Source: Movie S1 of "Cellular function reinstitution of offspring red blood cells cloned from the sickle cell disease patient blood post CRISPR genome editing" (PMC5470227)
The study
The authors isolate CD34+ hematopoietic stem/progenitor cells from 2–3 mL of sickle cell disease patient blood, treat them with CRISPR/Cas9 and a repair template aimed at the sickle mutation (HbS) in the beta-globin gene, grow single erythroid colonies, and study genotype, hemoglobin and cell behaviour in each clone.

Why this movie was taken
It is the edited-cell sample of a cell sickling assay; companion movies show unedited cells from the same patient and patient blood. The cells are human red cells differentiated in vitro from a cloned erythroid progenitor with one edited and one sickle allele (HBB*/HbS). They were mixed with 2% sodium metabisulfite to create hypoxia and sealed under a coverslip. Single panel, transmitted light, no fluorescent marker. Thirty pictures at 1-min intervals over 30 min, each shown for about 2 s. No clock or scale bar is visible in the supplied frames; magnification is not stated.

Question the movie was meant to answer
Does the shape of these genome-edited red cells change during 30 min of hypoxia, and if so, how and when?

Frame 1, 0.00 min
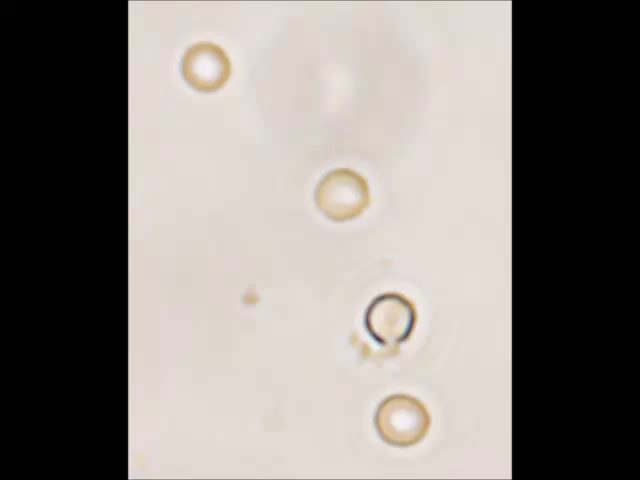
These are enucleated red cells grown from one edited progenitor, each essentially a membrane and spectrin skeleton wrapped around concentrated hemoglobin. In such a cell the excess membrane area lets a flexible disc deform and recover, provided the hemoglobin stays dissolved. Sickle hemoglobin threatens this: once it gives up oxygen, the valine at β6 fits a hydrophobic pocket on a neighbouring tetramer, and the molecules can stack into stiff fibres that push the membrane into points or crescents. Polymerization starts after a delay that depends very steeply on the concentration of deoxygenated HbS, so hemoglobin made from the edited allele could prevent it by diluting HbS and, if corrected to HbA, by entering fibres poorly. Metabisulfite under the sealed coverslip consumes oxygen, testing whether this HBB*/HbS mixture stays soluble.

At the start, three cells are smooth and round, with hemoglobin-absorbing rims around pale centres, as expected of discs with thin middles; none shows spikes or elongation, so there is no sign of fibres distorting them. The fourth body is different: a sharp, dark, refractile outline, interrupted on one side beside small granules, and little hemoglobin colour inside. It is possibly a damaged cell or ghost, or a bubble, so I would not count it as sickled.

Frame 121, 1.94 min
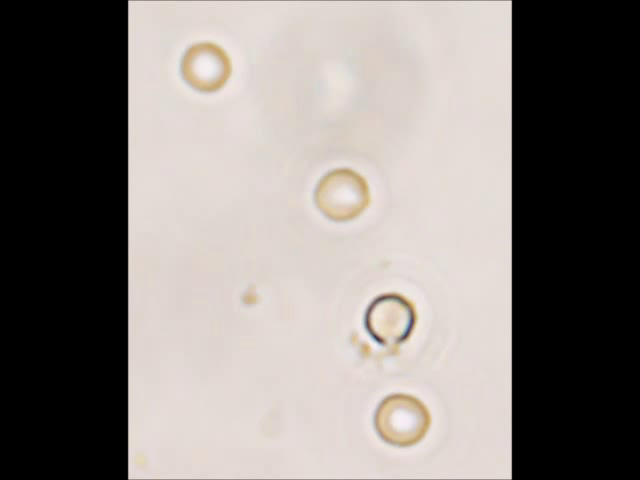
The edited red cells keep their shape through the first two minutes: all three discs stay round and smooth with their pale centres, and none grows a point or lengthens. Their hemoglobin is therefore not forming enough aligned fibre to push out the membrane, though short fibres or nuclei too small to see cannot be excluded.

Two minutes is already a meaningful test. In the companion movie of unedited cells from the same patient, one of three cells folds into a crescent within about one minute and a second by about two, so the reagent can deoxygenate HbS-only cells that fast. Oxygen removal may still have been slower on this slide. Nor does one non-sickle allele guarantee resistance, because in other work cells of sickle-trait carriers, which also mix HbA and HbS, sickle in sealed 2% metabisulfite preparations within 10 minutes at 37°C or an hour at room temperature [PMC4771139].

The refractile body and its granules are also unchanged, so it is not an actively sickling cell over this interval; its identity remains open.

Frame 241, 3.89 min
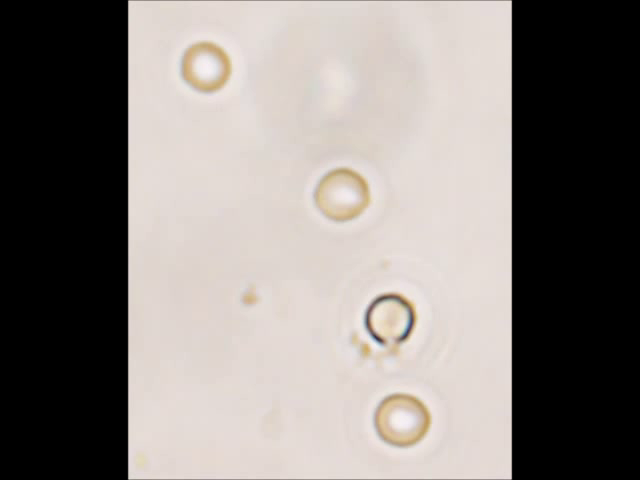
The edited red cells did not visibly change by about four minutes. All three discs keep smooth, round outlines and the same pale centres, so any HbS polymer present has not grown into bundles stiff enough to deform the membrane.

The preserved pale centres add that the cells have not swollen into spheres, and the smooth edges show no crenation from the metabisulfite. With no gross swelling or shrinkage, their hemoglobin concentration has probably stayed much the same. That matters because water loss would concentrate HbS and sharply shorten its polymerization delay.

The movie does not show how far the hemoglobin has deoxygenated: its absorbance looks steady, but this broad-spectrum view is a poor oxygen gauge. Soluble deoxygenated hemoglobin and incomplete oxygen removal therefore both still fit. The refractile body and its granules are also unchanged.

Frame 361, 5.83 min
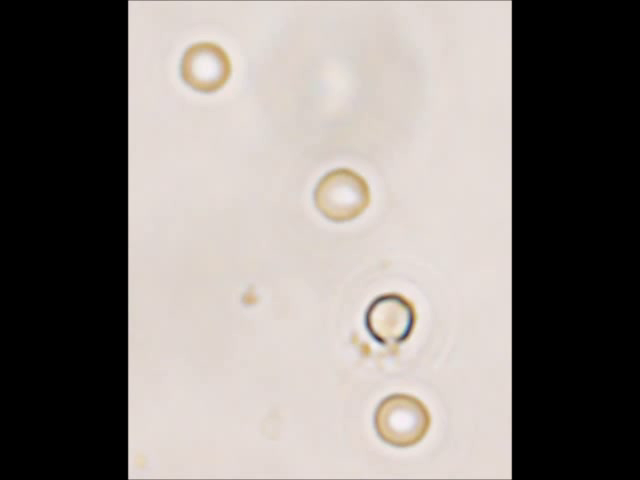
The edited red cells still did not sickle between about four and six minutes: all three outlines stay smooth and round, and no cell has developed a point or a long axis. The middle cell's pale centre sits off to one side, but it keeps the same position and form throughout, so this is more likely its resting shape, perhaps a slightly uneven or tilted disc, than a fibre bundle growing inside it.

The three cells also keep their hemoglobin colour, which argues against lysis and means the lack of distortion is not due to hemoglobin having leaked out. Polymer nucleation is random and occurs separately in each cell, so three intact discs agree with HbS being diluted below its polymerizing range, but they are too few, and it is too early, to exclude a long delay. The refractile body and its granules are unchanged.

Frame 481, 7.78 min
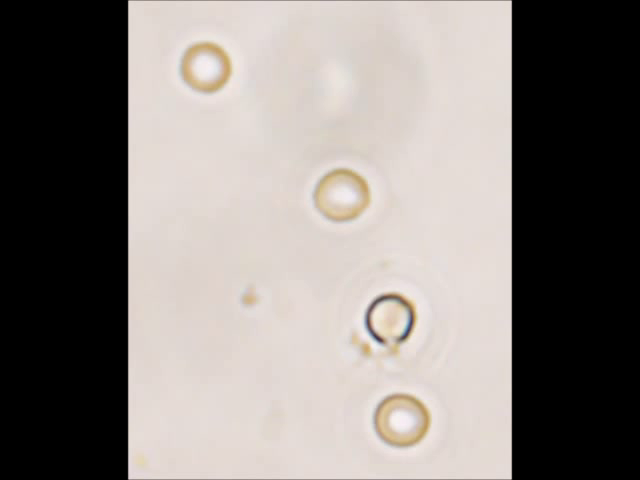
The edited red cells still show no sickling by nearly eight minutes: all three discs keep smooth, round edges and their own pale centres, including the off-centre one in the middle cell. If fibres are present, they have not gathered into bundles that can overcome the membrane skeleton.

Dilution of HbS by the edited allele's product is not the only explanation for this stability. Red cells grown in culture can make appreciable fetal hemoglobin, about 17% in unedited colonies in one study [PMC10722557], and its γ chains stay largely out of the polymer. Cultured cells can also be young and well hydrated. Yet in the companion movie two of three unedited cells from the same patient, also grown in culture, had sickled well before this time, so culture alone does not abolish sickling. The third stayed round, and three cells per slide are too few to separate the edit from cell-to-cell differences. The refractile body and its granules are unchanged.

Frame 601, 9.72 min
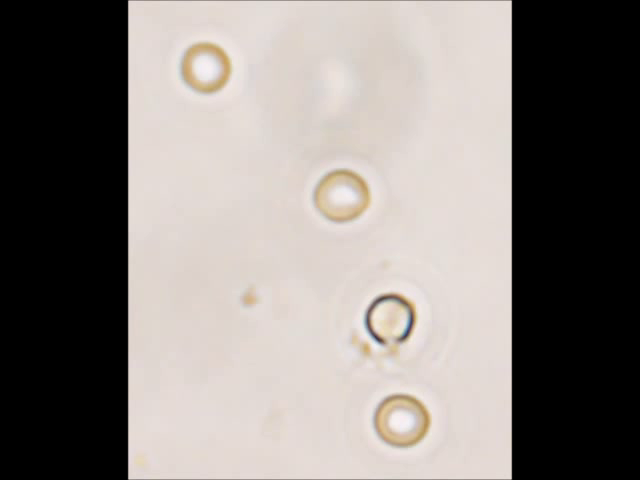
The edited red cells remain unsickled at almost ten minutes, about a third of the way through the assay: all three discs stay round, smooth and pale-centred.

A round outline alone does not rule out polymer. In other work, rapid deoxygenation of HbS starts many fibre domains at once, and the cell can turn grainy or mosaic while staying roughly round, whereas slow deoxygenation favours a few long bundles and the classic crescent. Here the hemoglobin-rich rims stay even, with no coarse patches or streaks, so neither pattern is visible, although fine texture would be lost at this resolution.

Fully deoxygenated HbS/HbS cells often polymerize within seconds or less, so if oxygen is already gone, this hemoglobin mixture is much slower to polymerize. The movie cannot show that it is gone. The refractile body and its granules are also unchanged.

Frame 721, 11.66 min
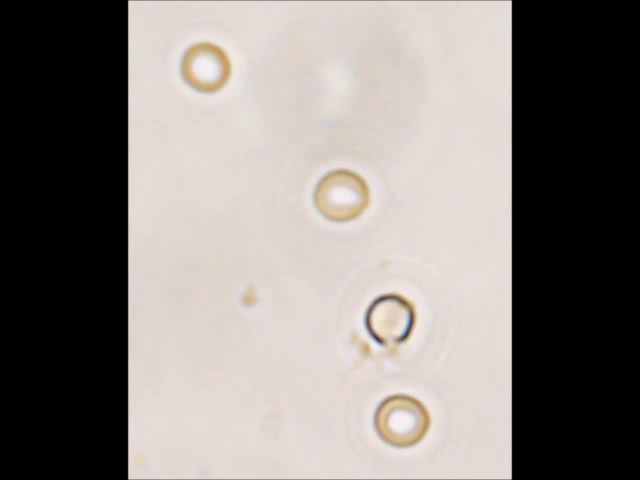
The edited red cells still have not sickled by nearly twelve minutes: all three discs keep smooth, round outlines. The middle cell's pale centre is slightly narrower, and those of the other two shrink a little as their hemoglobin-rich rims deepen. The outlines stay round, so this does not look like fibres pushing on a membrane. Slight thickening of the rims or a small focus shift could both produce it.

The absence of any intermediate shape is informative. In other work, new HbS fibres nucleate on the surfaces of existing ones, so polymer grows almost explosively once the delay ends [PMC7334536], and cultured HbS red cells in metabisulfite typically change shape within a few seconds [PMC3832362]. A cell would therefore probably go from disc to distorted between two pictures, rather than drifting slowly. These cells are either still in their delay, incompletely deoxygenated, or holding a mixture too dilute in HbS to polymerize enough to bend the membrane; their steady shape cannot tell which. The refractile body and its granules show no clear change.

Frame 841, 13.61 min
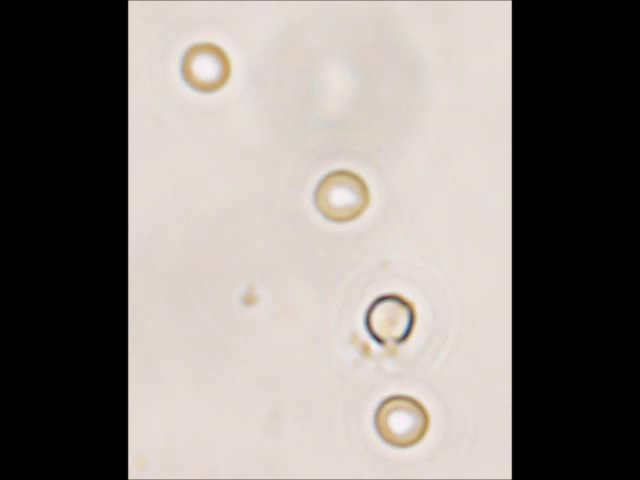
The edited red cells have still not sickled by about 13.6 minutes, nearly halfway through: all three discs remain smooth and round. The middle cell's pale centre becomes slightly more compact in the one new picture of this interval, and the rims of all three cells deepen slightly. A change shared by three separate cells without any distortion is unlikely to be polymer, which would start at its own random moment in each.

The clone is reported to make non-sickle β-globin and HbS in equal amounts, so protection could go beyond simple dilution. In other work, tetramers exchange their αβ halves, so much of the HbS ends up in hybrids carrying one βA and one βS chain. These enter fibres with a probability of only about 0.37 relative to pure HbS, and HbA itself is taken not to enter [PMC7334536], so more deoxygenated hemoglobin can stay dissolved. The movie itself does not show which tetramers are present. The refractile body and its granules show no clear change.

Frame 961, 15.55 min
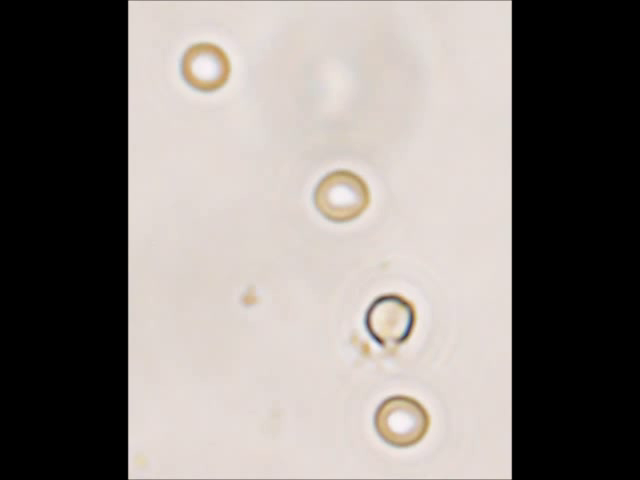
The edited red cells have still not sickled just past the halfway point: all three discs keep smooth, rounded outlines. They are, however, slowly changing together: since about eight minutes the upper and lower cells have narrowed by roughly 2.5% in diameter and the middle one by about 1%, while the hemoglobin-rich rims deepened and the pale centres tightened. A focus drift could do this, but the neighbouring refractile body keeps the same contrast, so slight rounding or thickening of the discs is also possible. Polymer growing in step in three cells is unlikely.

Small shrinkage matters because of a later route to sickling. In other work, deoxygenation of sickle cells opens a cation pathway that needs HbS polymer; calcium entering this way activates the Gardos potassium channel, and the loss of potassium and water concentrates HbS further [PMC2806905]. A narrowing this small, without distortion, does not show that this feedback has begun, and it cannot be converted to a volume here. How much oxygen remains is still unknown.

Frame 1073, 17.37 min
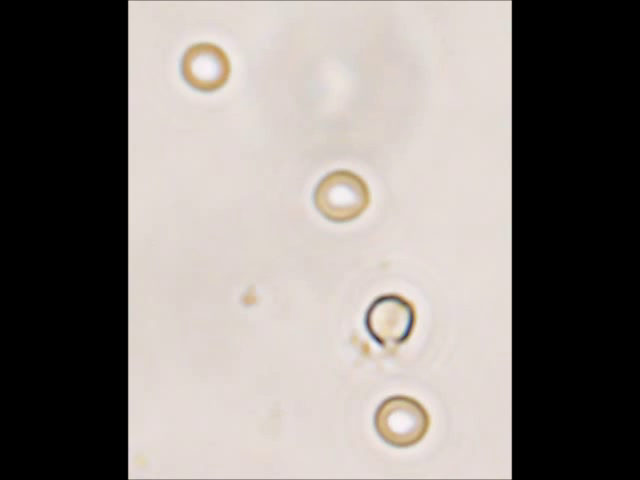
Nothing can be learned about the edited red cells between about 15.5 and 17.4 minutes, because the same picture is shown throughout: the round, smooth outlines and tightened pale centres are those already seen. Their lack of change here is therefore not evidence for or against polymer growing inside them.

Up to this picture, the stability still fits a large effect of HbS dilution. In other work, the polymerization delay depends on as much as the 40th power of HbS concentration, so that an 8% fall in hemoglobin concentration can lengthen it tenfold [PMC7334536]. Replacing about half of the HbS could therefore stretch seconds into many minutes. Fetal hemoglobin, better hydration or leftover oxygen could still contribute, and a longer delay is not the same as permanent protection.

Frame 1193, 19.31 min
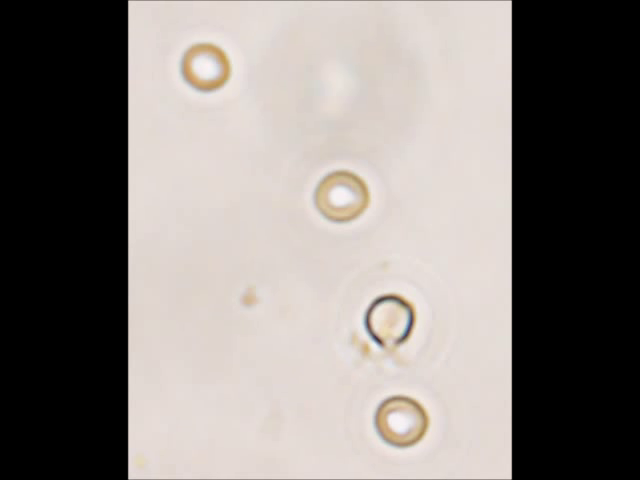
The edited red cells remain unsickled at just over 19 minutes, with no point or elongation, but the slow change shared by all three discs continues. Their outlines narrow a little more, making them about 3–4% smaller in diameter than at eight minutes, the hemoglobin-rich rims deepen, the pale centres tighten, and a faint inner contour shows in the lower cell's rim.

This drift does not look like sickling, because it is gradual and similar in three separate cells, and no streaks cross the rims. Focus drift remains possible, although the nearby refractile body and the debris do not sharpen with the cells. A real but mild reshaping could also be shared: in other work, low pH can turn discs into cups [PMC6474605], although long exposure to acid has instead given spiky cells [PMC11545479], and metabisulfite solutions are often acidic. Such bending would need no HbS fibres. The refractile body now tapers slightly toward its gap and the granule there is fainter, so it is not entirely static.

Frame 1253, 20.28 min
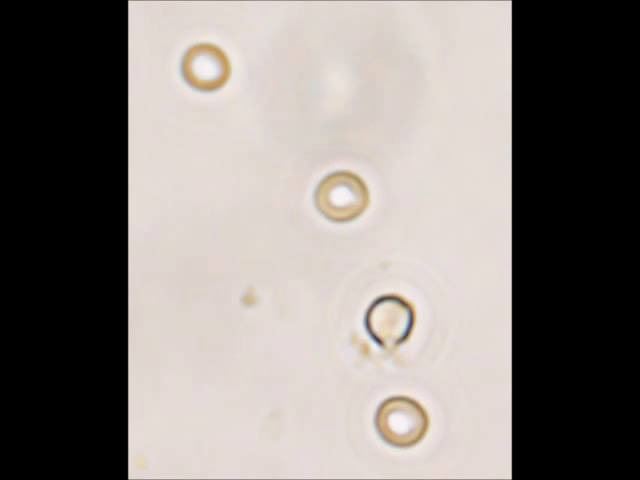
The edited red cells did not visibly sickle between about 19.3 and 20.3 minutes: all three discs keep smooth, rounded outlines and hemoglobin-rich rims. The middle cell's pale centre is marginally tighter and the other two hardly change, so the shared narrowing has nearly levelled off.

The upper cell helps to weigh the acid-cupping idea. Its pale centre looks broad, but it too has lost about 15% of its area since ten minutes, against roughly 20% in the middle cell and 14% in the lower one. All three membranes have therefore responded alike, as a shared change in the medium or a shared focus shift would predict. Neither explanation requires HbS fibres. With two thirds of the assay passed, the hemoglobin mixture is still not sickling any cell, whether because it remains soluble or because some oxygen is left. The refractile body shows no clear change in this interval.

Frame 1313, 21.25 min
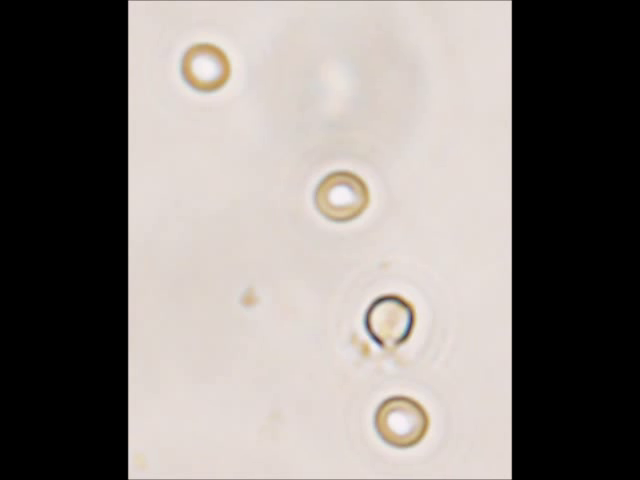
The edited red cells did not visibly change between about 20.3 and 21.3 minutes: all three discs keep smooth, round outlines, the same diameters and even, hemoglobin-rich rims. The pale centres of the middle and lower cells are no tighter beyond picture-to-picture flicker, so there is still no sign of HbS fibres spreading inside them.

All three discs lie flat and stay in place, so we see them face-on. A point or crescent growing in the plane of the disc would be obvious, whereas slight bending toward or away from the viewer could be missed. Strong folding or elongation should still narrow the outline, and none does. The hemoglobin mixture therefore remains either soluble or too sparsely polymerized to bend these membranes, with the amount of oxygen left still unknown. The refractile body is unchanged.

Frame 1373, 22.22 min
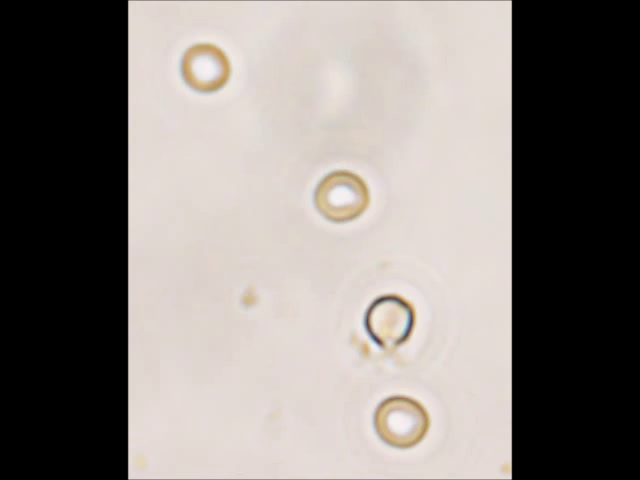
The edited red cells still have not sickled at just over 22 minutes: no disc has a point or a long axis. The slow tightening now reverses. The pale centres of the middle and lower cells each broaden by roughly 5%, the lower cell's inner contour softens, its outline widens slightly, and the upper cell's centre also opens a little.

The reversal argues against HbS fibres as the cause of the tightening. While oxygen is still being consumed, polymer should grow or persist rather than retreat. It also weakens acid-driven cupping, since metabisulfite would not be expected to become less acidic. A focus shift or a spontaneous relaxation of the discs fits better, and the single new picture cannot tell these apart, because any change between one-minute pictures looks like a step. The cells' shape therefore gives no sign that their hemoglobin has left solution, with the remaining oxygen still unmeasured. The refractile body shows no clear change of shape.

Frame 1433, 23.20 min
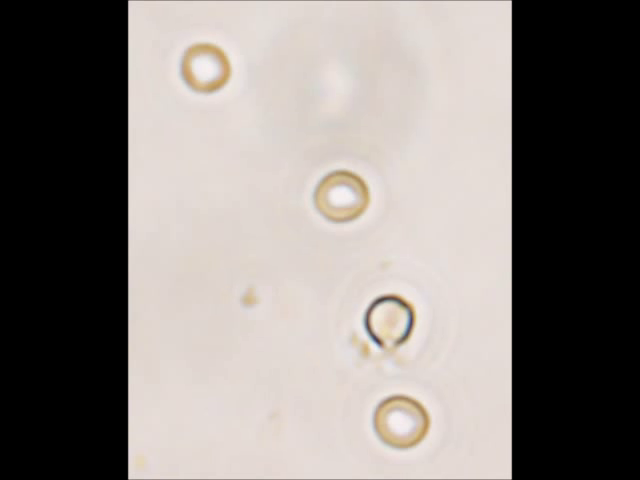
The edited red cells relax further between about 22.2 and 23.2 minutes: all three discs widen slightly, their rims lighten and their pale centres broaden, largely undoing the earlier narrowing. None has a point or long axis. The upper cell's pale centre is at the same time becoming less circular, a small change that could be slight flexing of its membrane.

Temperature is another possible contributor to the lack of sickling. In other work, cooling from body temperature makes deoxygenated HbS more soluble and greatly lengthens its polymerization delay, because hydrophobic contacts help hold the fibre together. A metabisulfite test for sickle trait accordingly allows 10 minutes at 37°C but an hour at room temperature [PMC4771139]. If this slide was at room temperature, which is not stated, the edited hemoglobin mixture faced a milder test than it would in the body. The unedited cells in the companion movie need the same temperature and oxygen removal for a fair comparison.

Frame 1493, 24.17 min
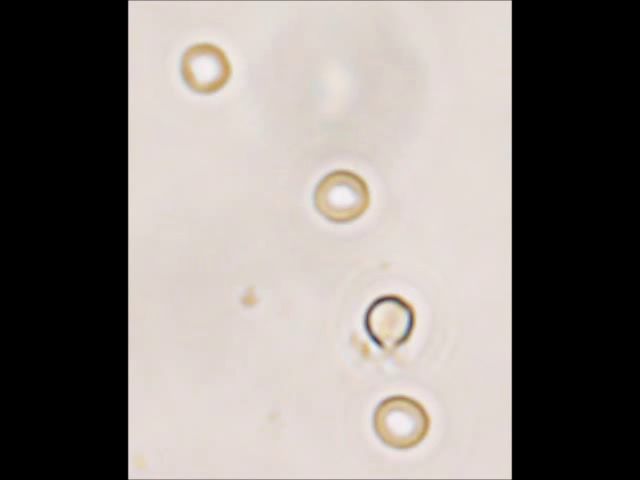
The upper edited red cell changes its form between about 23.2 and 24.2 minutes: its pale centre, circular at the start of the assay, becomes angular, and hemoglobin is now spread unevenly around its rim. Its outer edge stays round, with no point or long axis. The middle and lower cells do not show this, so a focus shift alone explains it poorly. Local bending of the membrane is likely; in other work, the first stage toward a spiky cell is a disc with several undulations around its rim, and nearness to glass can promote it [PMC6474605]. A little HbS polymer in this one cell cannot be excluded.

This is far from sickling, and the time already survived can be set against life in the body. In animal muscles, capillary transit takes about 0.2–1.5 s [PMC7334536], and a cell is back in the lungs within tens of seconds. Protection therefore needs only a delay longer than that trip. If these cells lost most of their oxygen early, their delay already exceeds it; if oxygen removal was slow or partial, the margin is unknown.

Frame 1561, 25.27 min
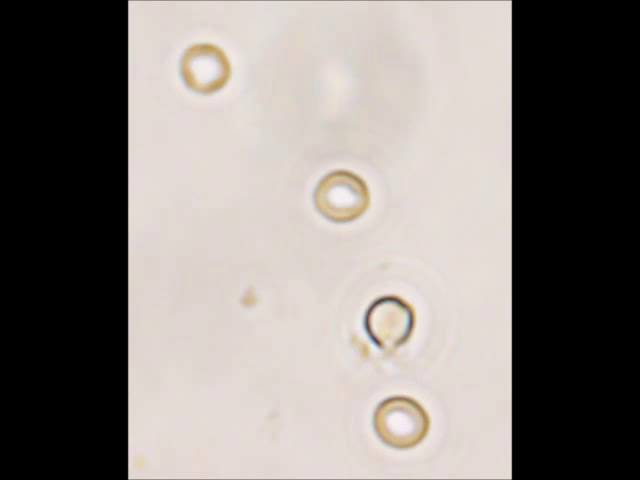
The edited red cells remain unsickled at about 25.3 minutes, but two of them are reshaping inside their rounded outlines. The upper cell's rim becomes more uneven around an angular pale centre. In the middle cell a dark inner contour, parallel to the rim on one side, sharpens and its pale centre starts to elongate, as if the membrane beside the dimple were folding. The lower cell keeps an even rim, so the differences between cells point to real changes in each rather than to focus alone.

Their common origin limits what the shared lack of sickling can show. Cells from one progenitor share the same HBB*/HbS genotype, whereas fetal hemoglobin and hydration can vary even among genetically identical red cells. Three matching outcomes fit a protection shared through the genotype, but only weakly. In other work, 53% of unedited cultured red cells from a sickle patient sickled during 30 minutes in metabisulfite [PMC3832362], so three unsickled cells could occur by chance about one time in ten.

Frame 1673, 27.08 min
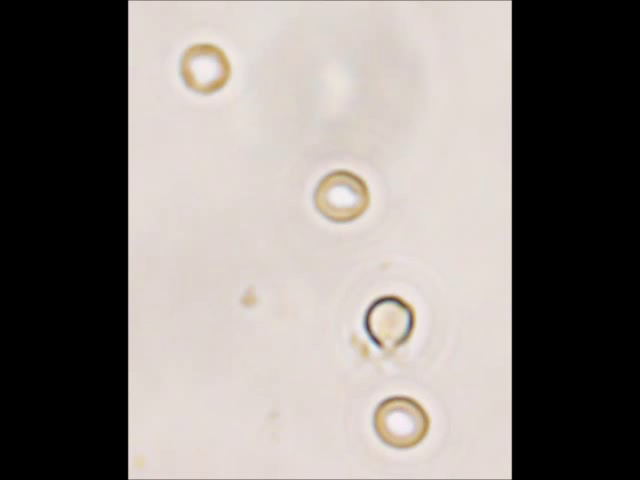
Nothing new is seen of the edited red cells between about 25.3 and 27.1 minutes, because the same picture is shown throughout. The angular pale centre of the upper cell and the inner contour of the middle cell are those already described, and their apparent pause is not evidence that the reshaping has stopped.

Energy loss is an unlikely cause of that reshaping. In other work, mature red cells make their ATP by glycolysis, without oxygen, and ATP depletion turns discs into spiky echinocytes [PMC6474605], usually over hours. Hypoxia alone should therefore not distort these cells within half an hour, so a crescent or spike would point fairly directly to polymer. None has appeared in the pictures so far, so the hemoglobin mixture has stayed soluble, or nearly so, under whatever deoxygenation was reached, which the movie does not measure.

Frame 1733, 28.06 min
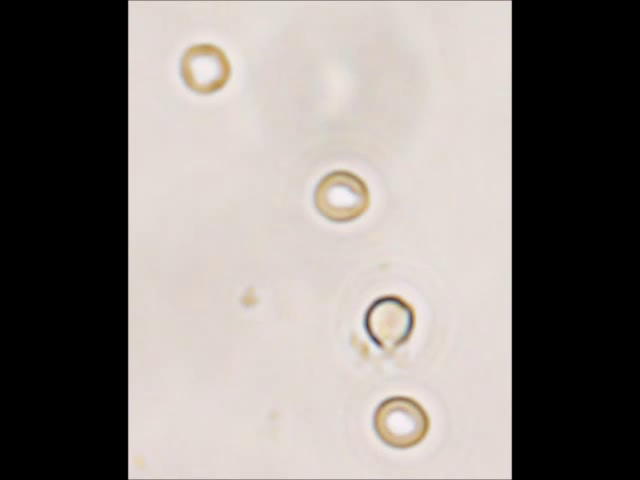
The edited red cells still have not sickled at about 28 minutes, although the middle cell's dimple narrows further. Its pale centre is longer and more pointed on one side, beside a darker inner contour, and its outline is very slightly flatter. The upper cell keeps its angular centre and uneven rim, with hemoglobin gathered more darkly in places. The lower cell stays smooth and round.

HbS polymer would be expected to stiffen a cell and push its edge out into points, and no edge does this. A gradual infolding of the dimple in the middle cell, by membrane and skeleton bending, fits better than a focus shift, because the three cells no longer change alike. A small amount of polymer in either altered cell cannot be excluded. The hemoglobin therefore shows no clear sign of leaving solution, with the oxygen left unmeasured.

